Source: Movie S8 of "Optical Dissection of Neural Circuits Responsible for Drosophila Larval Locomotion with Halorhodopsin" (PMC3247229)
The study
The authors express the light-driven chloride pump halorhodopsin (eNpHR-YFP), which silences neurons under yellow light, in Drosophila larvae and study the circuits behind peristaltic crawling, a wave of muscle contraction that runs from posterior to anterior segments.

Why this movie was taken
It belongs to the focal-inhibition experiments. A third-instar larva fed all-trans retinal is dissected and pinned on a silicon dish in Ringer's solution. C380-Gal4 drives eNpHR in motor neurons and sensory neurons. A 543-nm confocal laser is aimed at a restricted region of the ventral nerve cord while the preparation is quiescent, between bouts of fictive locomotion. Single view of the preparation through a 10x objective, filmed with a CCD camera; the red tint is not described as a marker. Videos were captured at 30 frames/s; playback speed, laser timing, targeted segment, orientation and scale are not given for this movie.

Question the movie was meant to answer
What, if anything, do the body-wall muscles do around a focal laser stimulus given in the quiescent state?

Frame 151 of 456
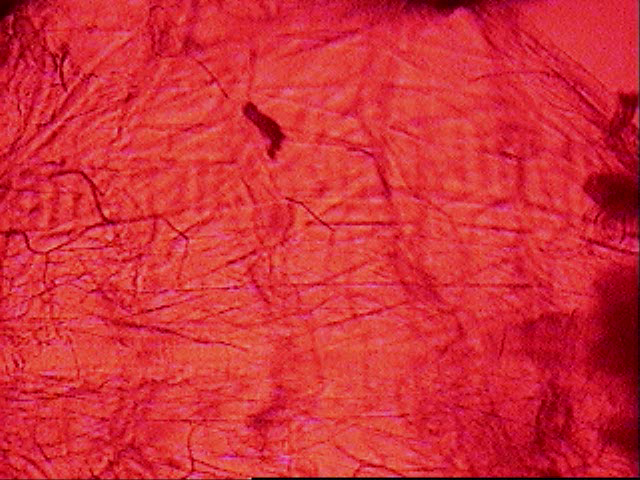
This is a filleted larva whose body wall still works as a motor circuit. Motor neurons in the ventral nerve cord send axons through the segmental nerves to muscles repeated in each segment, exciting them with glutamate, while sensory neurons report stretch and contraction back to the cord. In crawling, central circuits recruit the segments in turn, so contraction travels from tail to head. Here the wall lies spread and pinned, with faint muscle bands and dark, branching tubes that are probably tracheae, useful landmarks because the muscles drag them when they shorten. The dark, out-of-focus masses at one edge could be pins or overlying tissue, and I cannot identify the nerve cord with confidence.

The experiment asks what happens when the laser drives halorhodopsin to pump chloride into neurons of a restricted region of the cord. Hyperpolarising motor neurons that are already silent should not itself contract muscle, so any twitch would point to something else, such as rebound firing when the light ends or release of another circuit from inhibition.

The wall now looks extended, with no clearly bunched segment, consistent with relaxed muscle between bouts. One frame cannot prove quiescence, or show whether the laser is on.

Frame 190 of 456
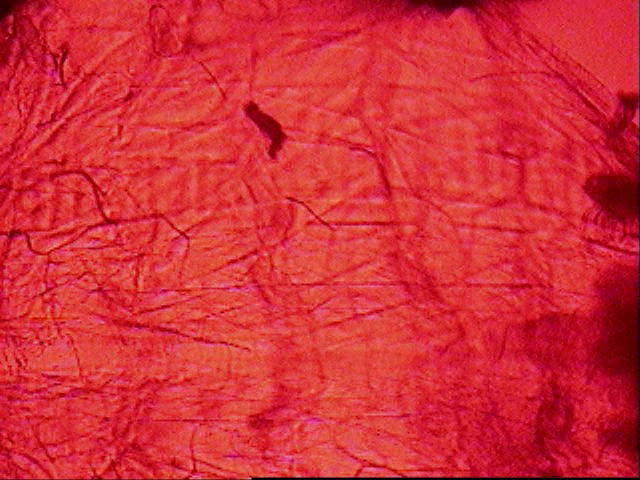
The body-wall muscles show no twitch or wave through this interval, which strengthens the earlier reading that the preparation is between bouts. The wall is not perfectly still, however. Tracheae and muscle bands on the side away from the dark masses creep slowly toward them, and the creep slows as it goes. No segment bunches up or passes a contraction to its neighbour. This smooth, fading motion is probably the wall settling after earlier activity or handling, so motor neurons are probably not delivering bursts strong enough to shorten these muscles, although weak firing would not show here.

The interval is only about 1.3 s if the movie plays in real time, so it could simply fall within a normal pause between waves. It also cannot tell us whether halorhodopsin is active. Muscles would look much the same with the laser off as with it hyperpolarising neurons that were already silent. What these frames do provide is a quiet, gently drifting baseline. A later twitch should stand out against it, and a slow response would have to show as a change in the speed of the drift.

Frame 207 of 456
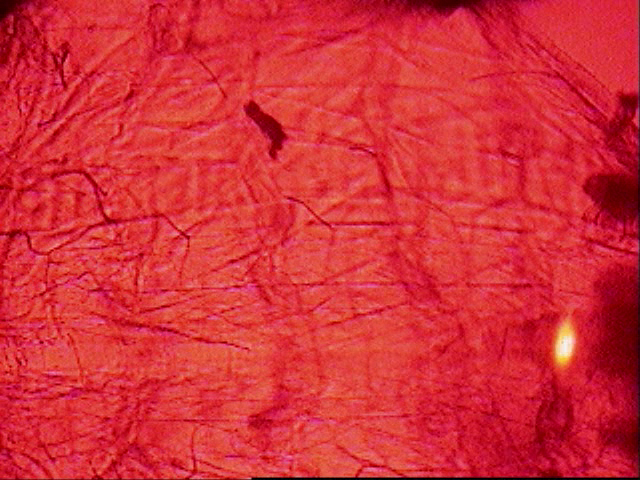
The laser now reaches the tissue, so halorhodopsin in any expressing neurons under the beam should begin pumping chloride inward and hyperpolarising them. A compact, elongated bright patch appears at frame 200 and stays. Its brightest part shifts within the patch, probably because the beam is scanning; this light marks the stimulus, not neuronal activity. It falls on the band of darker tissue that runs out from the dark mass. That band is therefore probably the ventral nerve cord that I could not place earlier, and the dark mass something beside or above it. In a companion movie of the same preparation, light at this same spot is described as silencing motor neurons of abdominal segment A2.

The body-wall muscles have not visibly answered: there is no twitch or bunching near the patch or farther away, and the slow pre-stimulus creep continues with no clear change yet. Halorhodopsin currents typically start within milliseconds, so silencing could already be established. The lack of a twitch fits the inhibition of quiet motor neurons, but only about 0.2 s has passed if playback is real-time, leaving room for a slower circuit response. With the light still on, post-light rebound remains untested.

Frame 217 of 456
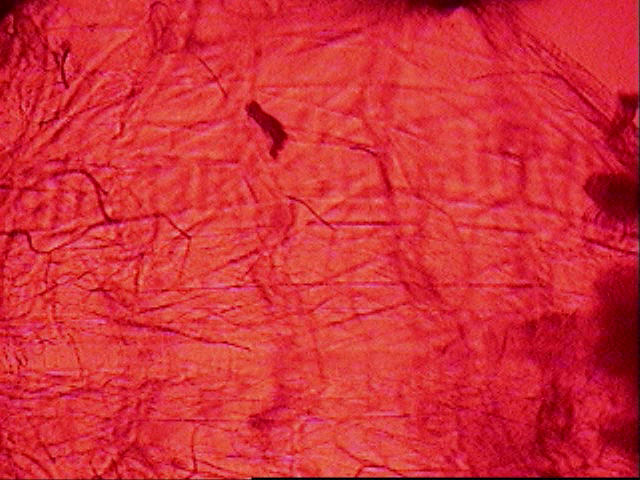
The body wall has begun to answer slowly. While the laser was still on, the part of the wall farther from the cord sped up its creep toward the lit end, from about 0.3 s after light onset, and it now moves several times faster than before the stimulus. Wall beside the target moves much less, so the tissue between is shortening slightly along the body axis. This is a smooth shift, not a twitch, and no single segment bunches. Either muscles in view are tightening weakly, or muscles beyond the view are loosening and letting the wall slide. Its timing points to the light, but a coincidence cannot be excluded from one onset.

Halorhodopsin in the targeted neurons should now be shutting off, because the laser patch is gone by frame 217 after about half a second. The pump needs continuous light, and in other preparations light-driven pumps switch on and off within milliseconds (PMC6882325). The neurons are therefore probably returning toward rest.

The rebound test starts only now. Abrupt loss of pumping can bring rebound depolarisation through chloride loading or voltage-gated currents. A shift that began in the light is not rebound, and one dark frame is too few to see any.

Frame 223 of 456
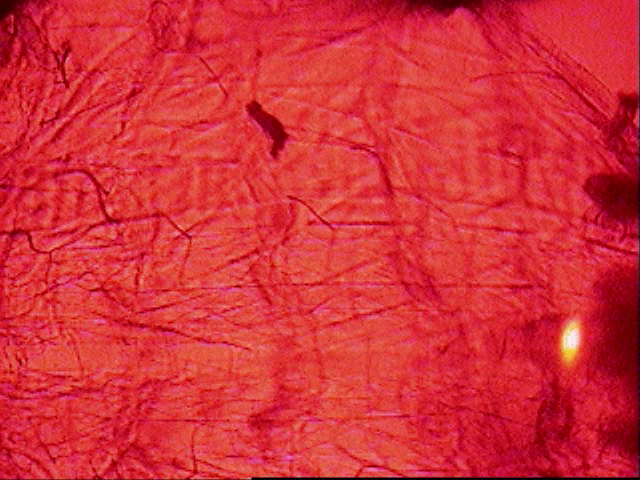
The targeted neurons are being hyperpolarised again: the laser returns to the presumed nerve cord at frame 222, after a dark gap of only about five frames (roughly 0.2 s in real time). The earlier note treated the light's disappearance as the start of the post-light period, but it was a pause in a repeated stimulus, either a separate pulse or a gap between scans.

The body-wall muscles did not twitch in that gap. The slow shift of the wall toward the lit end simply carried on through it, neither stopping when the pump should have shut off nor jumping as a rebound burst might make it. In a companion movie of the same preparation, filmed during a wave, muscles in the lit segment began to shorten again within such a gap, so 0.2 s is long enough for motor drive to return and show. The absence of a jump here therefore weighs against a strong, fast rebound, and the steady shift does not look like muscle following the targeted neurons on and off.

A slower rebound remains possible: in Drosophila motor neurons, hyperpolarisation also primes the A-type potassium current carried by Shal, which delays the first spike. Renewed pumping now probably cuts short any slow recovery. Two frames of light are too few to judge the response to this one.

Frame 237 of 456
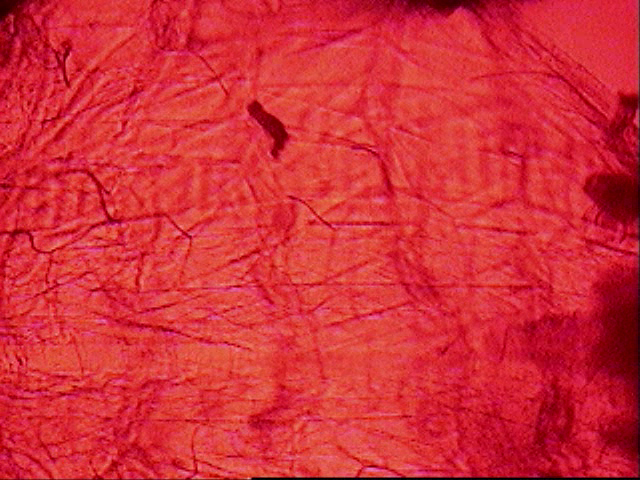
Halorhodopsin pumping is probably stopping again in the targeted neurons, because the laser stays on through frame 236 and is gone by 237. Like the first exposure, this one lasted about 15 frames. During it the bright patch moved steadily away from the dark mass, so the beam is probably sweeping repeatedly across a small region of the cord, with the dark gaps as resets between scans. Individual neurons probably receive brief, staggered hyperpolarisation, with those lit first recovering while later ones are still being lit.

The body-wall muscles make no twitch, but the wall goes on shifting smoothly toward the lit end. Landmarks far from the cord travel most and those beside it least, so the visible wall is shortening along the body axis, by a little under 1% since the light first came on. The shortening is spread broadly, with no one segment bunching, and it does not stop and start with each sweep. That fits a weak, slow change in tone across many muscles, or a passive slide as muscle outside the view gives way, better than bursts in one segment. The darker tissue at the target stands out now because the glare has gone, not because it contracted. It is too soon to judge rebound after this exposure.

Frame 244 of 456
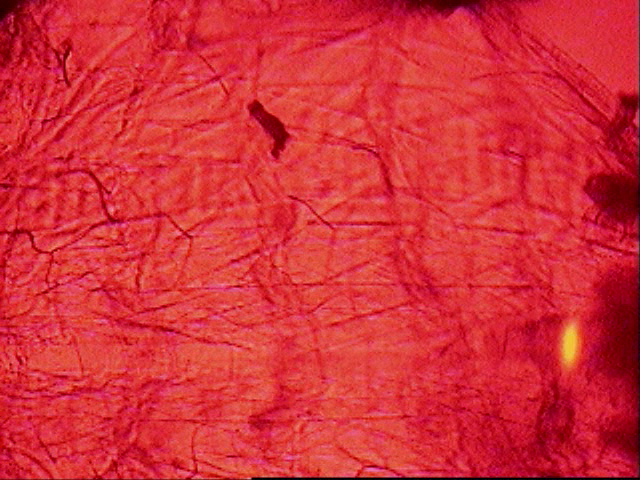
The same group of targeted neurons is probably entering a third round of halorhodopsin-driven hyperpolarisation. The laser reappears at frame 242 beside the dark mass and again begins to drift away from it, about 20 frames after the previous onset, much like the interval before that. This regular restart supports a repeating scan, so each neuron probably gets a brief chloride influx roughly every 0.7 s in real time and has most of each cycle to recover.

The body-wall muscles did not twitch in the second dark gap or the first frames of this sweep. The wall kept sliding slowly toward the lit end, now less fast than at its peak, without a clear change when the light went off or came back. A second gap without a jump further weakens the case for a strong, fast rebound, although a gap of about five frames cannot exclude a delayed one. A response that outlasts each gap would have to be slower than the pump itself, such as a gradual change in circuit excitability or the mechanics of a slack wall. Warming by the beam is another possibility.

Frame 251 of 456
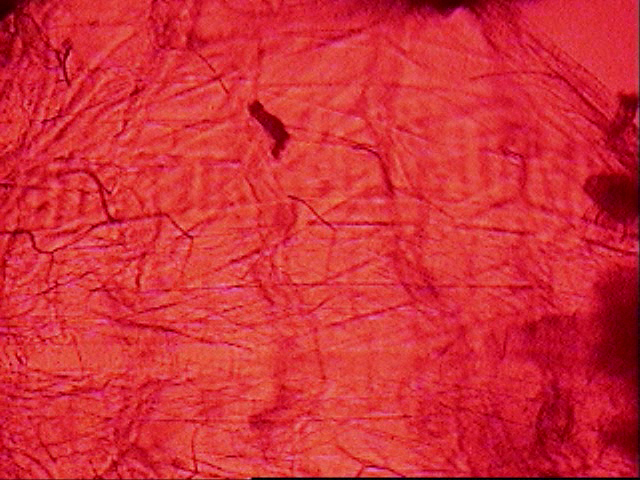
The targeted neurons have probably lost halorhodopsin pumping partway through the third sweep. The laser is still on at frame 247 but gone by 248, after only about six frames instead of fifteen. The beam had moved only slightly away from the dark mass, so neurons under the early part of its path probably received a third chloride influx, while those farther along received two and have had longer to recover.

This early stop breaks the earlier rhythm. The scan may have been switched off by hand, which would make this the true end of a stimulus lasting about 1.6 s in real time. If no light returns by about frame 262, when the next sweep would be due, the delayed-rebound test will finally be uninterrupted.

The body-wall muscles still show no twitch. The far part of the wall is still sliding slowly toward the lit end, so the visible wall has shortened by about 1% along the body axis since the first light. Whether that slide stops now that scanning seems to have ended is a useful test of whether the light drives it.

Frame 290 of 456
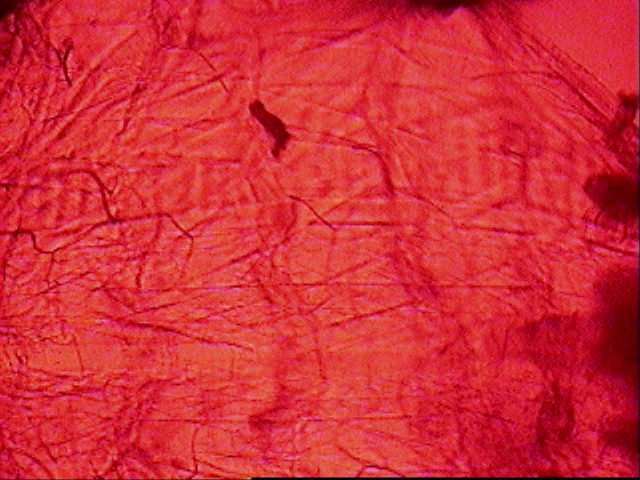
The body wall has come to rest, and the targeted neurons have had an uninterrupted recovery without driving a visible twitch. The slide toward the lit end slowed over the first half second or so after the light went off and was over by about frame 275. In all, the visible wall shortened by a little over 1% along the body axis. The slide sped up after the light came on and ended soon after it stopped, so it looks linked to the stimulus, but the wall did not spring back in the dark. A lasting shift without recovery fits slack muscle settling into a new position better than tension held only while neurons are silenced.

No light returned when the next sweep was due, which supports the earlier guess that the stimulus ended during the third sweep. The dark period is now about 40 frames, or 1.3 s in real time, with no local shortening and no wave starting. This weakens the case for delayed rebound much more than the short gaps could: even a first spike held back by Shal current would probably have arrived by now. Perhaps quiet motor neurons are hyperpolarised too little or too briefly to rebound. A very small twitch or subthreshold firing remains possible.

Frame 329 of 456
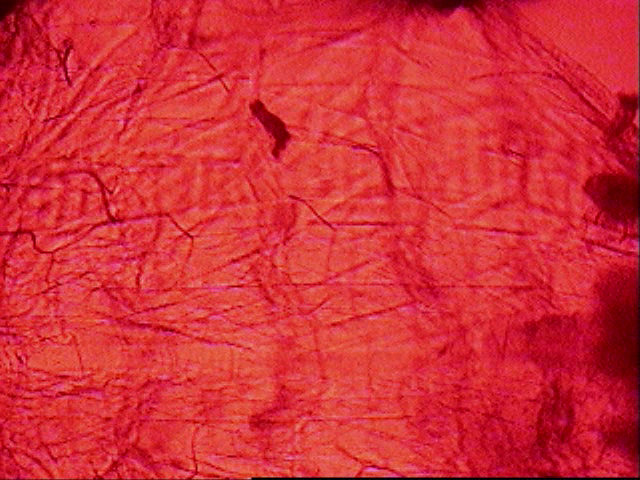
The motor circuit is still resting. The body-wall muscles are now stiller than at any earlier time: tracheae and muscle bands near the target and farther away hold their places, the slow slide has not resumed, and no laser patch is seen. The dark period has reached about 80 frames, or 2.7 s in real time. That is far longer than halorhodopsin takes to shut off in other preparations, so a directly triggered rebound now looks unlikely. The quiet also gives a cleaner baseline than the drifting one before the first light.

C380-Gal4 also drives the pump in sensory neurons, but a still wall probably generates little stretch feedback, so silencing their terminals in the cord would have removed little input from the circuit. That may be one reason the network produced no wave.

No spontaneous wave has begun either, so the central circuits that start crawling are probably still in a pause. A contraction appearing from here on would be harder to tie to the stimulus, because a new bout could begin on its own.

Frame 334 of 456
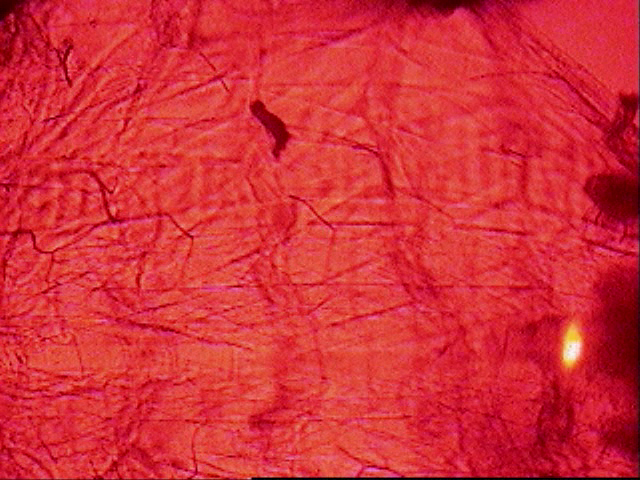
The targeted neurons are probably starting a second bout of halorhodopsin-driven hyperpolarisation. The laser returns beside the dark mass, barely visible at frame 333 and bright by 334, after about 84 dark frames (2.8 s in real time). That gap is far longer than the pauses between sweeps, so this is probably a new stimulus rather than a late continuation of the first.

The body-wall muscles were still relaxed when the light came on, with bands and tracheae keeping their spacing near the target and farther away. The new trial therefore starts from a quiet circuit. Membrane potential has probably had time to recover, and much of any chloride load may have been cleared by transporters, though neither can be seen here.

The last note's worry that any later contraction would be hard to assign to the stimulus now eases, because this onset gives a fresh time reference. One or two lit frames are too few to judge a response.

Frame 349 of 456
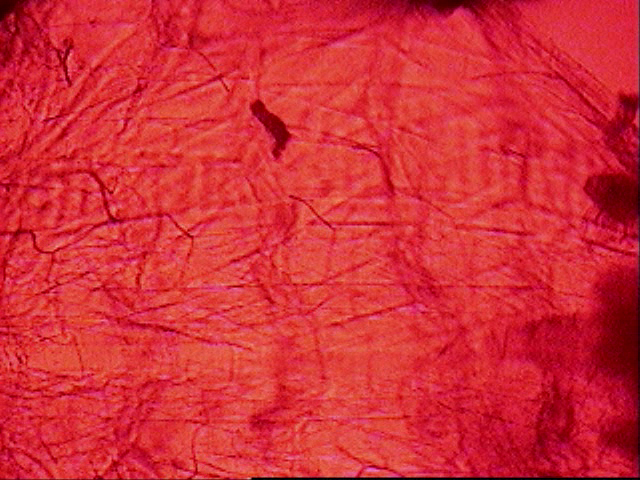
Halorhodopsin pumping is probably stopping again in the targeted neurons, as the laser stays on through frame 348 and is gone by 349. This exposure matches the first two sweeps, lasting about 15 frames with the same slow drift away from the dark mass. The trial therefore probably repeats the earlier one on the same neurons, lighting those along the path one after another instead of holding them all hyperpolarised together.

The body-wall muscles again made no twitch under the light. The far part of the wall stayed in place for most of the sweep and may just be starting to move toward the lit end, by far less than in the first trial. Two trials now agree that this brief silencing does not release strong motor drive from a quiet circuit. The likely reason is that the motor neurons had little ongoing firing to lose. Failure to hyperpolarise them seems less likely, because in a companion movie of the same preparation light at the same spot made a contracting segment lengthen again.

Only one dark frame has passed, so rebound is untested here. If scanning continues, the next sweep is due around frame 353.

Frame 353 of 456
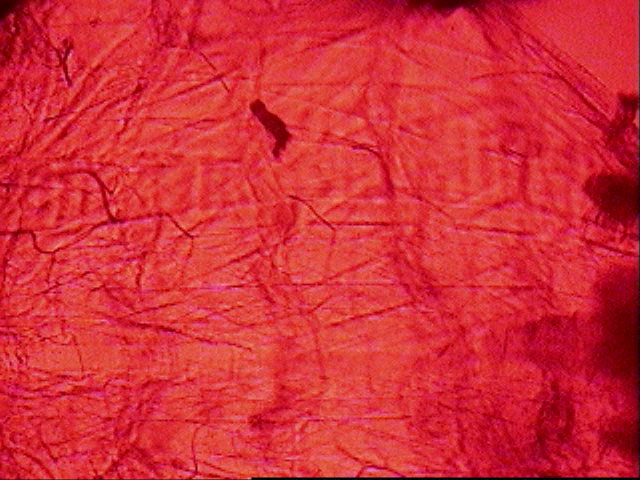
The targeted neurons are still in the dark gap after the sweep, and the muscles they might drive have not twitched. No laser patch is back by frame 353, so halorhodopsin has probably been off for at least five frames, or roughly 0.2 s in real time, and membrane potential should be near rest again. There is no local bunching and no wave starting. The far wall is creeping toward the lit end again, too little so far to be sure it is a response.

This repeats the result of the first trial's short gaps: a strong, fast rebound burst would probably have begun to shorten muscle by now, while a delayed spike or a slower network response would not yet show. The next sweep is due about now, so this frame cannot tell whether scanning is continuing or has stopped. If light returns, recovery will again be cut short. If it does not, a second uninterrupted test of delayed rebound begins.

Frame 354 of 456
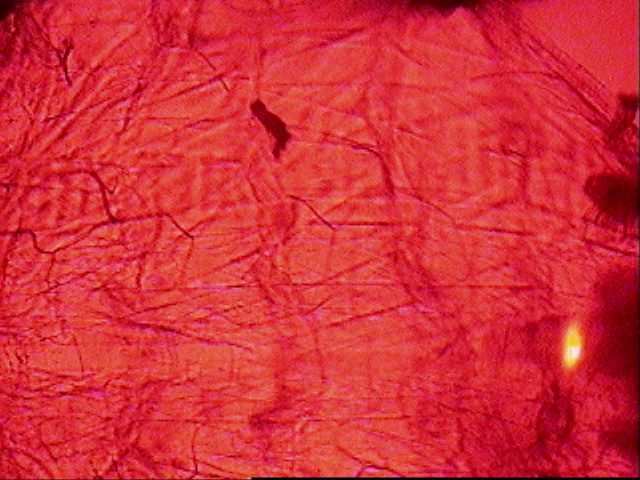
The targeted neurons are probably being hyperpolarised by halorhodopsin again, because the laser is back beside the dark mass at frame 354, about 20 frames after this trial's first sweep began. That matches the spacing in the first trial, so scanning has continued. The open question from the last note is settled: recovery has been cut short, and an uninterrupted test of delayed rebound must wait until this scanning stops.

The body-wall muscles entered the new sweep relaxed, with muscle bands and tracheae keeping their spacing near the target and farther away. The short dark gap therefore ended without a visible twitch, as both gaps did in the first trial, which again argues against a strong, fast rebound. Neurons near the start of the scan path are probably taking in a second load of chloride in this trial, but one lit frame is too brief for any motor response to show.

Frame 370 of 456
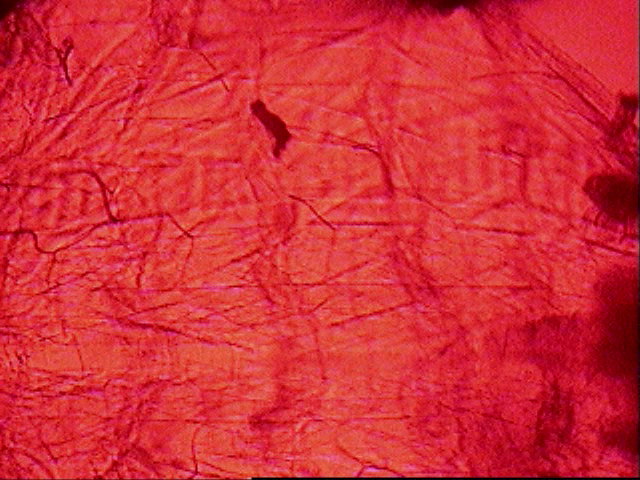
Halorhodopsin pumping is probably stopping again in the targeted neurons, as this trial's second sweep ends: the laser is still on at frame 368 and gone by 370, after about 15 frames. The lit patch moved away from the dark mass as before, but only by about its own narrow width. I would therefore soften the earlier picture of brief, staggered silencing: unless glare exaggerates the patch, neurons near the middle of the path may stay lit for much of each sweep, and their hyperpolarisation would overlap.

The far part of the body wall has again shifted slowly toward the lit end, after holding still through the long dark period. The movement is much smaller than in the first trial, well under half a percent of the wall's length, with no twitch or bunching. A second start soon after a light onset makes chance less likely as the explanation, although two trials are few. The weaker repeat would fit slack already taken up in the first trial, or a fading response. It does not look like release of strong motor drive, which fits targeted neurons with little ongoing firing to lose. Too few dark frames have passed to judge rebound, and another sweep would be due around frame 374.

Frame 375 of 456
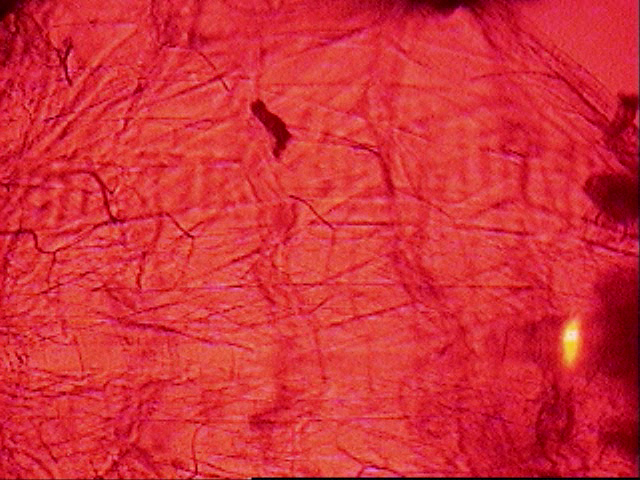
The targeted neurons are probably entering a third round of halorhodopsin-driven hyperpolarisation in this trial. The laser returns beside the dark mass at frame 374, on the predicted 20-frame rhythm, so the pump again cuts recovery short after a dark gap of roughly 0.2 s in real time. The body-wall muscles showed no twitch through that gap or in the first two lit frames, and any shift of the wall here is very small. This repeats the evidence against a strong, fast rebound but leaves a delayed one untested.

Where a response should appear also matters. In third-instar larvae the nerve cord is much shorter than the body, and long segmental nerves carry motor axons back to their own segments, so the muscles controlled by the lit neurons lie well away from the beam. In a companion movie of the same preparation, light at the same spot relaxed a contracting segment in the middle of the view. That segment shows no lengthening of its own here, as expected if its motor neurons were not holding it contracted. The first trial stopped partway through its third sweep, so this one may soon reach the same point.

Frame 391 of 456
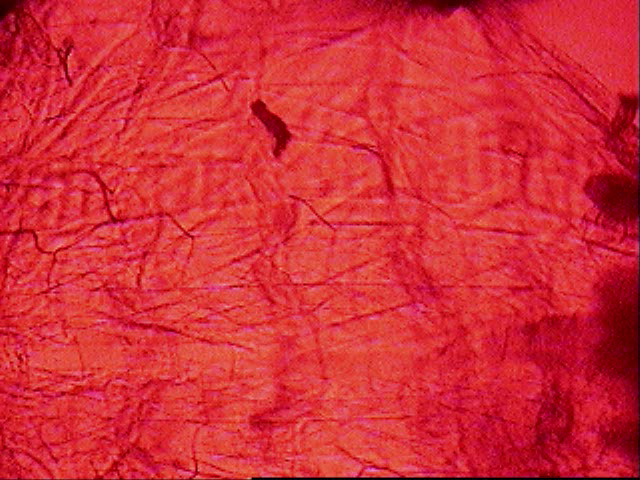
The targeted neurons have probably finished a third full round of halorhodopsin pumping and are returning toward rest. The laser is still on at frame 389 and gone by 391, after about 16 frames. The last note expected this sweep to stop early, as in the first trial, but it ran its full course, so the neurons have now received more light than in that whole trial.

The body-wall muscles made no twitch, and the far wall crept only slightly further toward the lit end. The added exposure has not built up into a contraction, and it has moved the wall much less than the first trial did, so the shift does not scale with the amount of light. The neurons' connections may help explain the lack of motor output. Work in larvae suggests that motor neurons also influence central circuits through gap junctions. Hyperpolarisation spreading that way would tend to quiet coupled premotor cells, not drive them.

At most two dark frames have passed, too few to judge rebound. Another sweep would be due around frame 394.

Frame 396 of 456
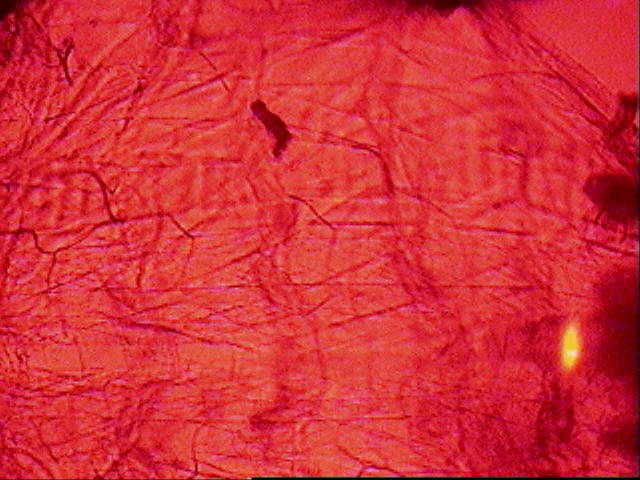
The targeted neurons are probably entering a fourth round of halorhodopsin-driven hyperpolarisation in this trial. The laser returns beside the dark mass at frame 395, about 20 frames after the last onset, so scanning has continued and again cuts recovery short. The body-wall muscles stayed relaxed through the dark gap of about 0.2 s (in real time) and into the first two lit frames, with bands and tracheae keeping their spacing. This is another gap without a strong, fast rebound, and delayed rebound still awaits a longer dark period.

Repeated light need not mean steadily stronger silencing. In other preparations, halorhodopsin current sags under sustained light as some pumps enter an inactive state that recovers slowly in the dark, so this sweep might move slightly less chloride than the first. Sweeps this short probably limit that loss, but muscle stillness cannot reveal it: motor neurons that were already quiet would leave the wall relaxed with strong or weak pumping.

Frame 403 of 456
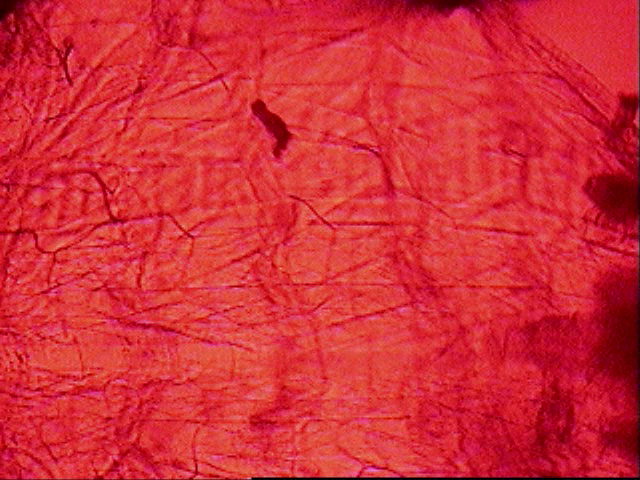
Halorhodopsin pumping in the targeted neurons has probably been cut off early in the fourth sweep. The laser is still on at frame 399 but gone by 401, after only about five or six frames, and the patch had barely moved away from the dark mass. The first trial also ended mid-sweep, so this stimulus has probably ended too, after about 2.2 s in real time including its dark gaps. If so, no light should return around frame 415, and delayed rebound can be tested after a longer exposure than before.

The body-wall muscles remain relaxed, with bands and tracheae keeping their spacing near the target and farther away. At most three or four dark frames are too few to judge. Visible rebound would also probably need more than one spike: in other work, larval muscles contract in a graded way as motor neurons fire in bursts, so an isolated rebound spike might shorten them too little to see at this magnification.

